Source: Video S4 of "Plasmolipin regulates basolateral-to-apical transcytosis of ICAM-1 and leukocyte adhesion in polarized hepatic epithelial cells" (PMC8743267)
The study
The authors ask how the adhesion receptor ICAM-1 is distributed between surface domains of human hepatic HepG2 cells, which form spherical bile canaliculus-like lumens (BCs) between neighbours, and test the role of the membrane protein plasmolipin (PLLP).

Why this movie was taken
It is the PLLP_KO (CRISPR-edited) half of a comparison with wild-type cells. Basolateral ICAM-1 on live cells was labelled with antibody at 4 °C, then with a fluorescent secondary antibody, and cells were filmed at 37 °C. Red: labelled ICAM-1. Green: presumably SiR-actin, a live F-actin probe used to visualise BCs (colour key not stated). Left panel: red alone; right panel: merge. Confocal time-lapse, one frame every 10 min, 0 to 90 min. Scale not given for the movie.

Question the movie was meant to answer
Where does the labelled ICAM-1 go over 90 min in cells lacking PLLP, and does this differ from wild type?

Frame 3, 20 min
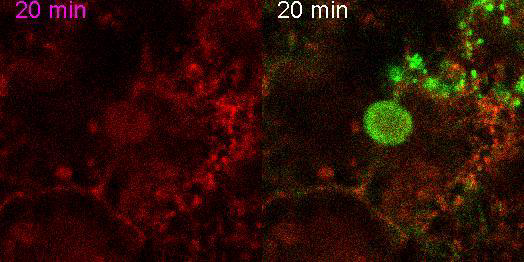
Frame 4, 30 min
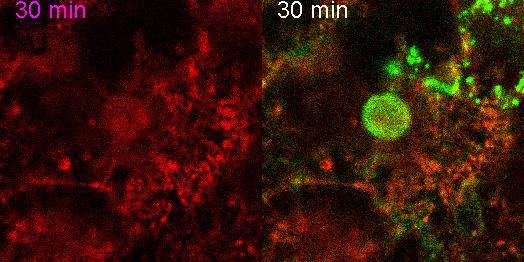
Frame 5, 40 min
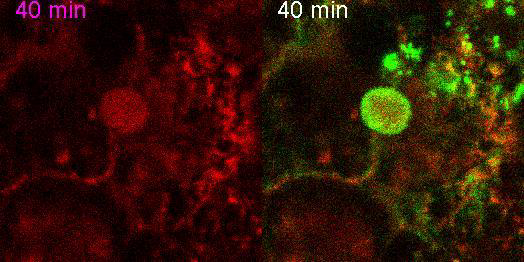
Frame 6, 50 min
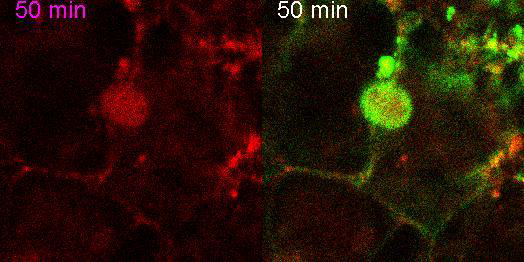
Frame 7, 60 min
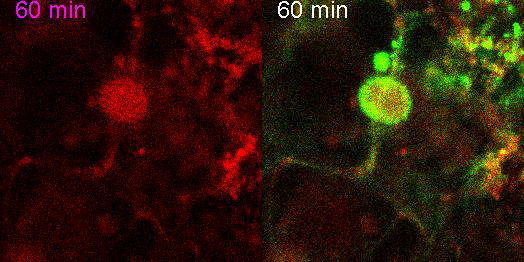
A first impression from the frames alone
ICAM-1-channel signal fills the BC as a disc, with no ICAM-1 rim and no visible stream of carriers. Seen: from 20 to 60 min the BC interior outpaces the cytoplasm of the cell across the lumen, then holds. The signal is even or strongest centrally, while presumed F-actin is strongest at the rim. Receptor delivered to the apical membrane could fill the disc if it sits on long microvilli projecting into the lumen. Inference: equally possible are shed antibody, labelled antibody leaking through the tight junctions, or dye freed by antibody breakdown and exported into the lumen, as hepatocytes export many small organic compounds. Each would make apparent 'transcytosis' without receptor transport. The neighbouring bright actin foci are ICAM-1-poor, so simple bleed-through is an unlikely main source.

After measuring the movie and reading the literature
Labelled ICAM-1 fills the bile canaliculus interior
In one filmed knockout bile canaliculus, antibody-tagged ICAM-1 filled the inside rather than outlining it; the source paper already shows this and places the receptor on the microvilli that crowd the space, though the live movie itself cannot tell microvilli from dissolved label.

What cannot be tested comes first: no photobleaching, 37 °C tracer or secondary-only control is available for the live assay, so the movie alone does not show whether the luminal label is bound or dissolved.

What is seen, in one canaliculus: ICAM-1-channel signal inside it rises from 27 to 187 grey levels in 90 min. Relative to the left cell it climbs from 1.4 to about 5-6 by 50-60 min and then roughly holds; relative to the right side it later falls. The signal is even (centre/inner periphery 0.95-1.05 at 20-70 min) while actin is weaker centrally (0.78-0.93). The reader's 'strongest centrally' is not supported once the edge is excluded. From 40 to 70 min no red rim appears in 4 of 4 frames, but at 20 and 30 min 3 and 5 of 12 sectors exceed the centre. A thin shell of label would not look like this in simulation.

One of three other movies repeats it cleanly: wild type, with no red rim in 5 of 5 unsaturated frames. S1 fills but has a brighter lower edge at 70-80 min, and S2 does not fill. So it is not confined to the knockout, and not universal.

Bleed-through is an unlikely main source: in wild type, actin is bright at time zero with low red, and red then rises by itself.

The reader held microvilli and soluble label equally possible. Fixed-cell data in the paper favour microvilli: translocated gold is mainly microvillar, rises over 90 min in lumens crossed by microvilli, and is seen again in S4. ICAM-1-GFP fills canaliculi without antibody, and total ICAM-1 fills them in single planes and XZ views. Antibody at 4 °C does not reach the lumen. The fixed assay detects the antibody itself. A later paper places ICAM-1 nanoclusters on these microvilli.

Against this reading, some fixed images show a darker centre or ring (Fig. 1b, S1a, S3b), a short-brush model leaves a dim centre, and texture cannot resolve microvilli. A minor soluble share remains possible.

The paper shows this same canaliculus in Fig. 4f and plots luminal intensity for at least 24 canaliculi per genotype. Verdict: a real disc, most likely ordinary apical receptor, already in the source paper.

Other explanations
1. Soluble label as the main source (Texas Red freed from the F(ab) and exported, or shed complex): about 12%. For: smooth, even disc in S4 and S3. Against: primary antibody on microvilli in fixed cells; edge-weighted S1. Untested live; a minor share is not excluded.
2. Leakage through tight junctions: about 3%. Against: anti-ICAM-1 at 4 °C does not label the luminal pool (Fig. 1c) and secondary added at 4 °C after 90 min does not label the BC (Fig. S6c). Leakage at 37 °C not tested.
3. SiR-actin bleed-through: about 2%. WT green is 202 at 0 min while red is 36 (outside 16, so low but not zero); red then rises about sevenfold with green nearly flat, though partly saturated. S4 foci red/green is 0.34-0.62 against 0.61-1.02 in the disc at 20-70 min.
4. Cap section of a thin shell: about 2%. Actin rim visible in the same plane; simulation.
5. Focus or display changes: the nuclear area brightens at 30 min then falls; affects the rate, not the shape.

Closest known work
PMC8743267 (source, opened): same BC, same disc in Fig. 4f, microvillar site by EM. Nothing new remains except that a soluble share in the live assay is unaddressed in the passages read.
PMC11006420 (same group, eLife 2024, opened by passages): ICAM-1 and EBP50 nanoclusters on BC microvilli by super-resolution; steady-state receptor, not transcytosed live label.
PMC4582071 and PMC5510616 (title and opening only): background on hepatocyte polarity; soluble ICAM-1 release from endothelium.
Two searches for dye export or free label posing as transcytosis gave no direct match; this is a limited search.

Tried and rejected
Texture and red-green correlation inside the disc: cannot separate microvilli from fluid. Raw negative correlation in S4, -0.05 to -0.31 except 0 and 10 min: a radial-gradient effect, gone after detrending at 20-80 min. Automatic lumen mask in S1: failed, it took nearly the whole box, so its depth profile is discarded and only the pictures and the column profile are used. WT profile after 50 min: 57-80% of interior red pixels saturated. 'Strongest centrally' in S4: dropped after a check. WT versus KO rates: one BC each, not compared.

